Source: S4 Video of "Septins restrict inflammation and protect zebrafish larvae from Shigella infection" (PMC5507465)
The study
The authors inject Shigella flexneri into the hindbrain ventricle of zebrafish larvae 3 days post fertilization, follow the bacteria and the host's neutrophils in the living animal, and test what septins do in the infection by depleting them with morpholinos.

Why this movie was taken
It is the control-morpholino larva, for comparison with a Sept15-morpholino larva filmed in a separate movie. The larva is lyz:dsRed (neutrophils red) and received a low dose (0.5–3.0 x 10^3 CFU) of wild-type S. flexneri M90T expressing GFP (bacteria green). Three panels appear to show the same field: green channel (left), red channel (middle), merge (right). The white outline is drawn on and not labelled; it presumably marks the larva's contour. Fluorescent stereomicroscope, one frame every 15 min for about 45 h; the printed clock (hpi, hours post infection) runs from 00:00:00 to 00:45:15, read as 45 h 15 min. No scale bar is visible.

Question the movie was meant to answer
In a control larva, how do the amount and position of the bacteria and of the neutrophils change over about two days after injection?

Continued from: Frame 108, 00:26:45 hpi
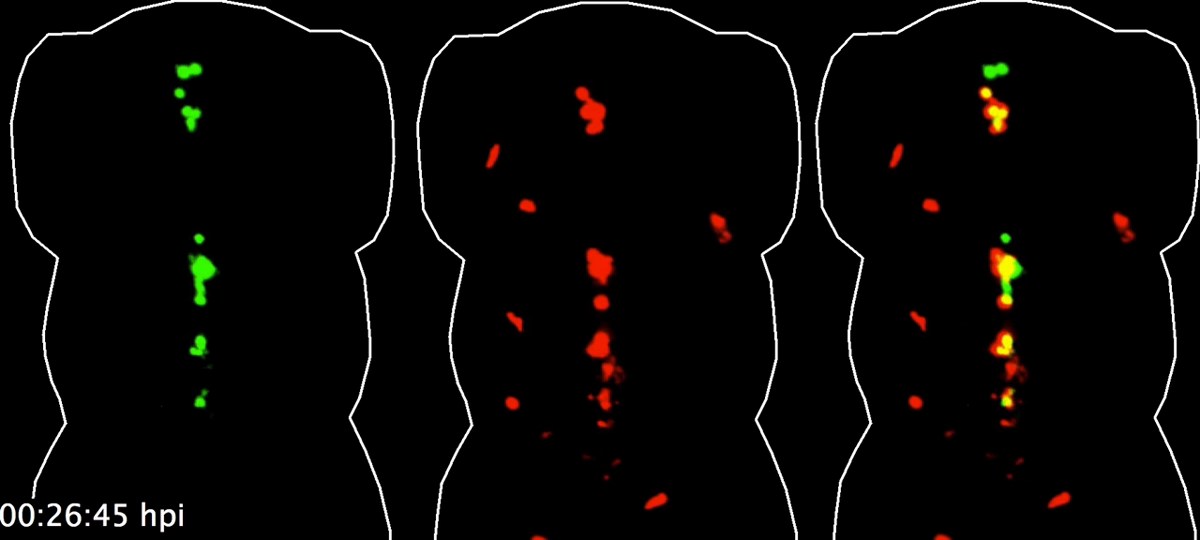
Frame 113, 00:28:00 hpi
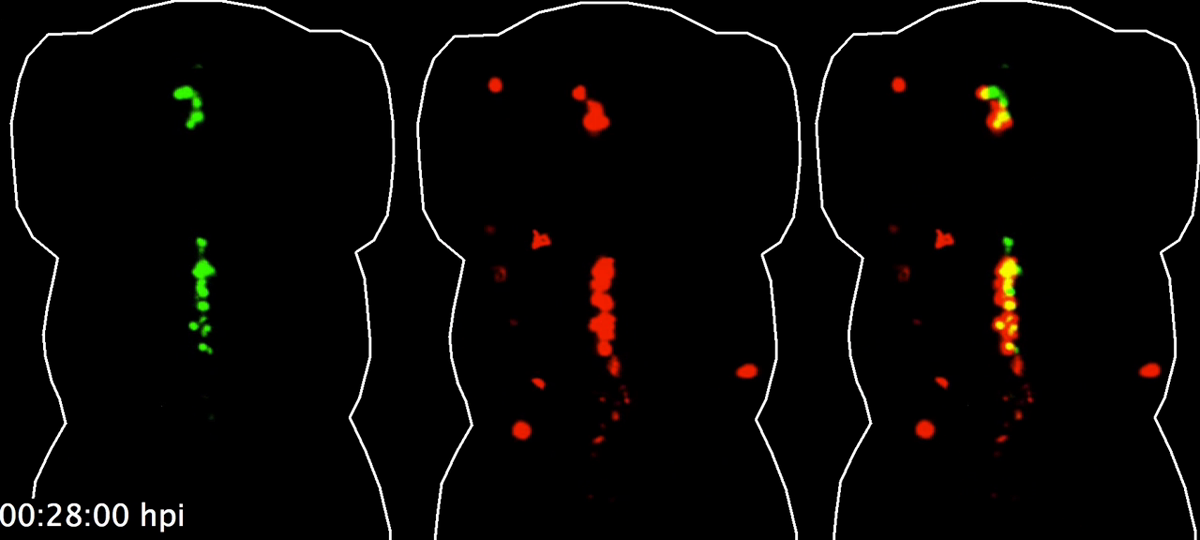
The neutrophils along the midline are consolidating around the surviving *Shigella*. The middle knot and rear group start as separate bodies, link up from 27:30 and form a nearly continuous column by 28:00. At 27:00 and 27:30, cells beside the column are gone a frame later, consistent with joining it. Meanwhile the bulky middle cluster narrows and becomes a chain of small spots, mostly overlapping neutrophils, as expected if bacteria are being divided among phagocytes. Some killing is likely, but redistribution along the column could contribute.

The hindmost rear spot fades by 27:30 and is essentially gone by 28:00, leaving neutrophil fragments with almost no GFP. This is probably local clearance at the cost of neutrophils, although earlier spots here returned.

At the front, the exposed focus persists until 27:45, then GFP shifts back against the neutrophils; drift or an unlabelled macrophage could have moved it. On one flank, what is probably a single neutrophil crawls steadily forward and away from the midline, so at least some flank cells are patrolling or dispersing rather than homing to bacteria.

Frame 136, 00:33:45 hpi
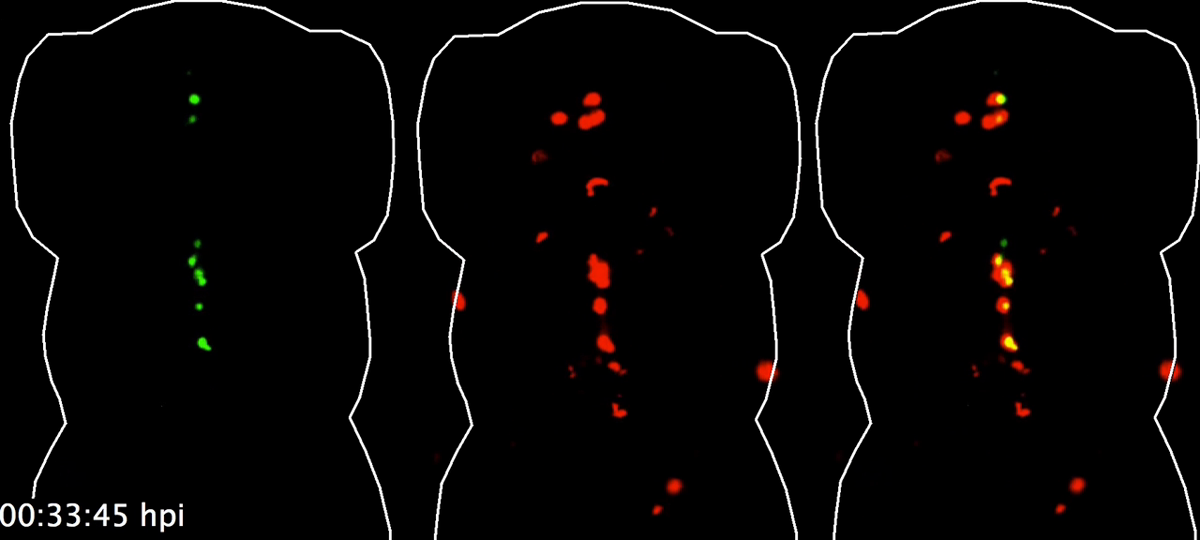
The larva's control of *Shigella* is now accelerating: GFP, already well below its mid-infection level, falls by roughly two-thirds again to a few small spots. Neutrophils pack onto the rear of the midline column by 31:00, where GFP forms a bulky clump. The group turns ragged at 31:45, and by 32:45 only fragments and a faint streak remain, with GFP there nearly gone. Neutrophil coverage of the midline also drops by about a third. Such a fast collapse fits neutrophils killing bacteria and then dying, though some may have crawled away. Killing is incomplete: a bright spot is back in this region from 33:30 and overlaps a compact neutrophil by 33:45. As GFP just ahead of it falls by a similar amount at the same time, bacteria were probably carried rearward from the middle knot rather than regrown.

At the hindmost site a spot returned at 28:15 and was seen repeatedly from 28:45 to 31:00, so its earlier loss was not clearance; it is absent from 31:15.

At the front, the bacterial chain shrinks to two spots beside or within neutrophils, which separate into distinct bodies by 33:45. Neutrophils also appear along both flanks and farther back, consistent with continued traffic or early dispersal.

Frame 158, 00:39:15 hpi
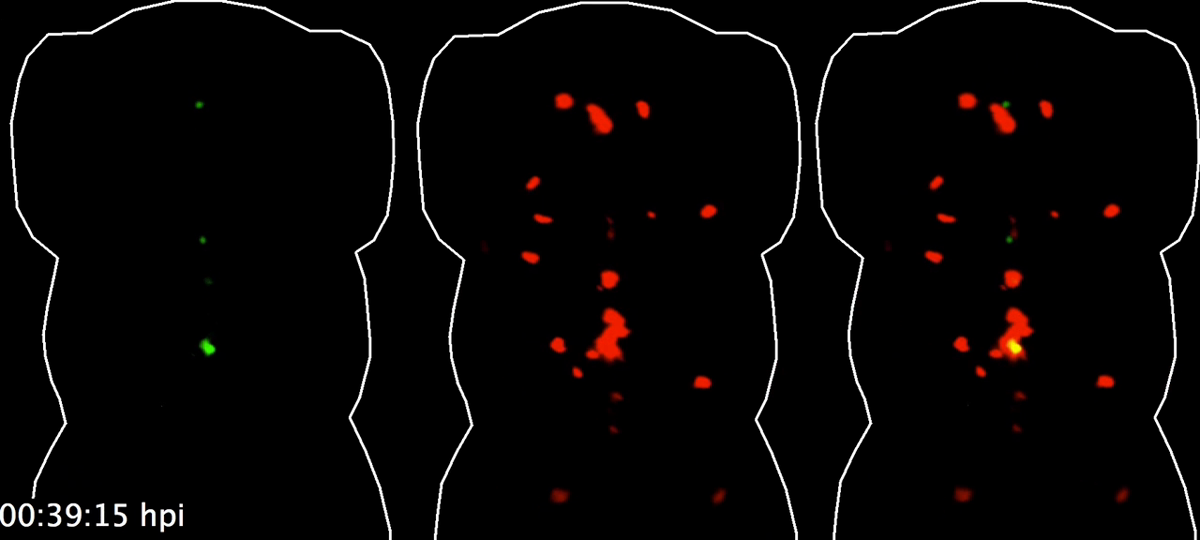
The larva is now reducing *Shigella* to one main pocket, while neutrophils regroup around it. The middle neutrophil knot stays compact through 37:30, with GFP still bright inside. By 38:15 it has separated into a chain of distinct bodies with only faint GFP, and by 39:15 a single neutrophil remains near a trace of signal. Over that last hour the rear neutrophils merge into a larger mass around one bright GFP clump. Killing probably explains much of the middle loss, but infected neutrophils moving rearward could have carried bacteria there; regrowth or unmasking at the rear is also possible, since GFP there rose at 36:30 and dimmed again by 37:30.

At the front, the remaining spot fades from 37:30 to a speck beside persistent neutrophils, consistent with killing. A dim speck ahead of the middle cluster persists without neutrophil cover, perhaps slow-growing bacteria or bacteria inside an unlabelled macrophage. More neutrophils occupy the flanks, but the renewed rear cluster argues against general dispersal.

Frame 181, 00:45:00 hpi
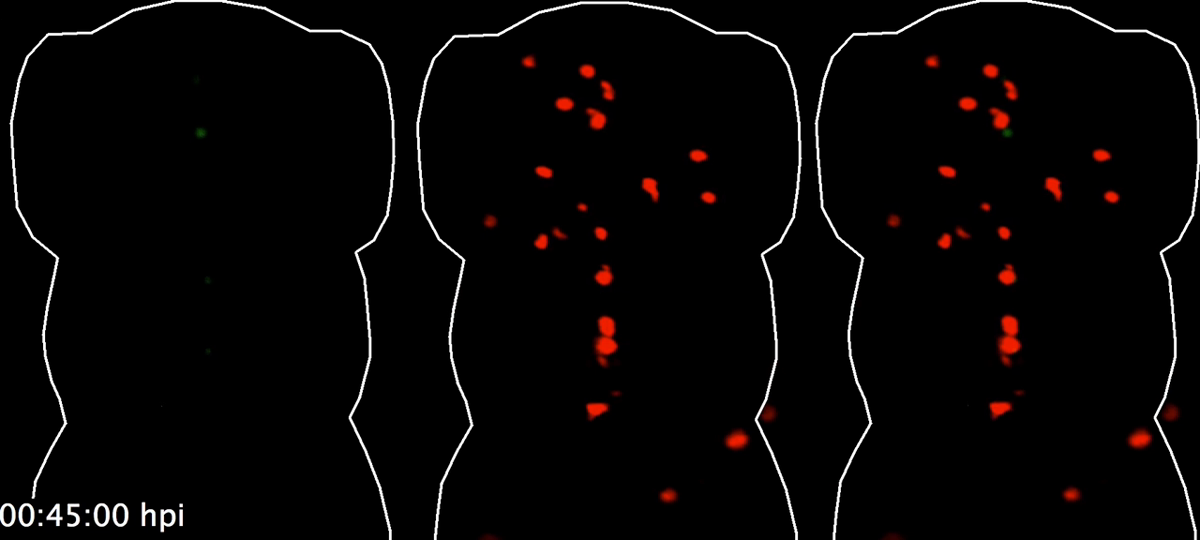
The larva has nearly cleared the *Shigella* still detectable by GFP, and the neutrophil swarm is loosening as its target disappears. The rear clump condenses to one compact spot by 41:15, stays bright inside the neutrophil group through 43:00, shrinks by 44:00 and is only a trace at 45:00. This loss within neutrophil cover fits killing inside phagocytes, though GFP quenching could contribute and earlier spots returned. The uncovered speck ahead of the middle cluster fades by 42:45 before a neutrophil from the knot crawls through its site at 43:00–43:15, which favours an unlabelled macrophage or bacterial death. At the front, the long-lived spot is lost between 41:45 and 42:15, while a fainter one comes and goes behind the neutrophils there. That second spot is now the strongest signal left, so sterility is not shown.

The rear neutrophil mass reduces to two bodies by 44:00, with dim fragments behind that probably include dying cells. Front neutrophils spread out, and midline cells become spaced apart. Yet labelled neutrophils cover about as much of the midline, and of the flanks, as they did near 39:15–40:00. The swarm is therefore rearranging into single cells more than emptying, and inflammation is only starting to resolve.

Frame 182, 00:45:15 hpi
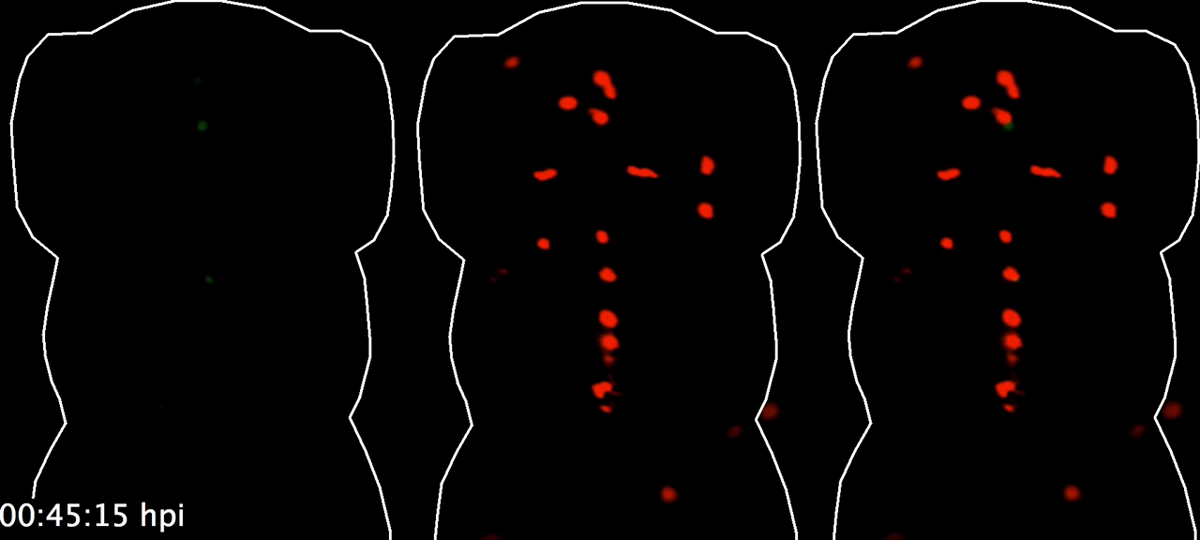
The larva ends the recording with *Shigella* nearly undetectable but neutrophils still active, so bacterial loss is running ahead of the end of inflammation. Over these 15 minutes the last GFP trace at the rear disappears, while a faint trace remains over a midline neutrophil farther forward. The front spot shifts slightly forward and now touches a neutrophil, which fits attachment or uptake, though a cell beside or above it would look the same.

The neutrophils differ by place. Most midline cells stay rounded and nearly in position, whereas those off the midline stretch or shift, as expected of crawling cells. The hindmost group breaks into a ragged body with small pieces, perhaps a dying cell, although a moving cell could also look like this. Two front neutrophils draw together again, so dispersal there is not steady.

Overall, this control larva contains the infection after early bacterial expansion and repeated neutrophil gathering. Septins' contribution can be judged only against depleted larvae.

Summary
In this larva, neutrophils are drawn to *Shigella* growing along the midline of the head, surround it in repeated waves, and bacterial signal eventually falls to traces. At 0:00 the bacteria form separate deposits, probably spread through connected brain ventricles, while most neutrophils lie elsewhere. Neutrophils gather from about 2:30–2:45 and arrive in larger numbers at 8:00–9:15, first on the flanks and then on the midline. *Shigella* GFP still expands roughly threefold, peaking at about 12:00–13:00, so growth probably outpaces killing at first. From 10:30 the rear mass breaks up under neutrophil cover, largely by moving forward, and neutrophil engagement spreads headward from the rear lobe to the forward lobe and then, by 19:15, the middle deposit. By 21:30 neutrophils overlap all three main deposits, though the front mass breaks open again at 22:00–23:15. A near-continuous neutrophil column holds a chain of small bacterial spots at 28:00. GFP falls sharply by 32:45, rebounds locally at the rear, and is almost gone by 45:15. Killing inside phagocytes probably explains most of the loss, with unlabelled macrophages possibly helping. Midline neutrophil coverage drops by about a third around 31:00–33:00, then stays nearly level, so many neutrophils remain.

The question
The bright bacterial area first increases (0:00 to about 12:30), then falls to about half its peak by 21:30, a third by 28:00, a tenth by 33:45, and is nearly undetectable at 45:15. Neutrophils move from the front and flanks, and in from the trunk, onto the rear and front deposits, reach the middle one later, form dense midline groups, and finally become separate cells, many still on the midline. For visible position and overall trend in this larva, the answer is clear. For amount it is partial: bright GFP areas are not bacterial counts, merged neutrophils cannot be counted, and overlap does not prove uptake. In the companion Sept15-morpholino movie, GFP instead keeps spreading until past 40 h. One larva of each kind, with differently placed deposits, cannot show what septins contribute or how typical this course is.

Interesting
1. Neutrophils largely bypass the middle deposit until about 19:15, apart from one cell that crawls through it at 15:00–16:45, although bacteria are bright there. Tissue access or local chemokines may limit recruitment, or the swarm may have to spread headward to reach it. The delay is clear, the cause uncertain. Confocal imaging with ventricle and chemokine reporters, plus injections at different sites, could test it.

2. Rear neutrophils repeatedly become dim, uneven fragments after gathering on bacteria (19:15–23:00, 25:30–26:45, 31:45–32:45). Neutrophils may die during clearance and be replaced. I am moderately confident in fragmentation, less so in death. Photoconversion, a death dye and a caspase reporter would separate death, departure and replacement.

3. Bacterial spots fade and return, the front mass spreads after neutrophils cover it (22:00–23:15), and a bent GFP body beside it, never covered by a neutrophil, rounds up at 24:00 and vanishes. Bacteria may survive in and escape from phagocytes, including macrophages, but drift, focus or GFP quenching could mimic this. I am confident of the spread, unsure of escape. A pH-stable bacterial reporter, labelled macrophages, high-resolution tracking and timed colony counts could test it.

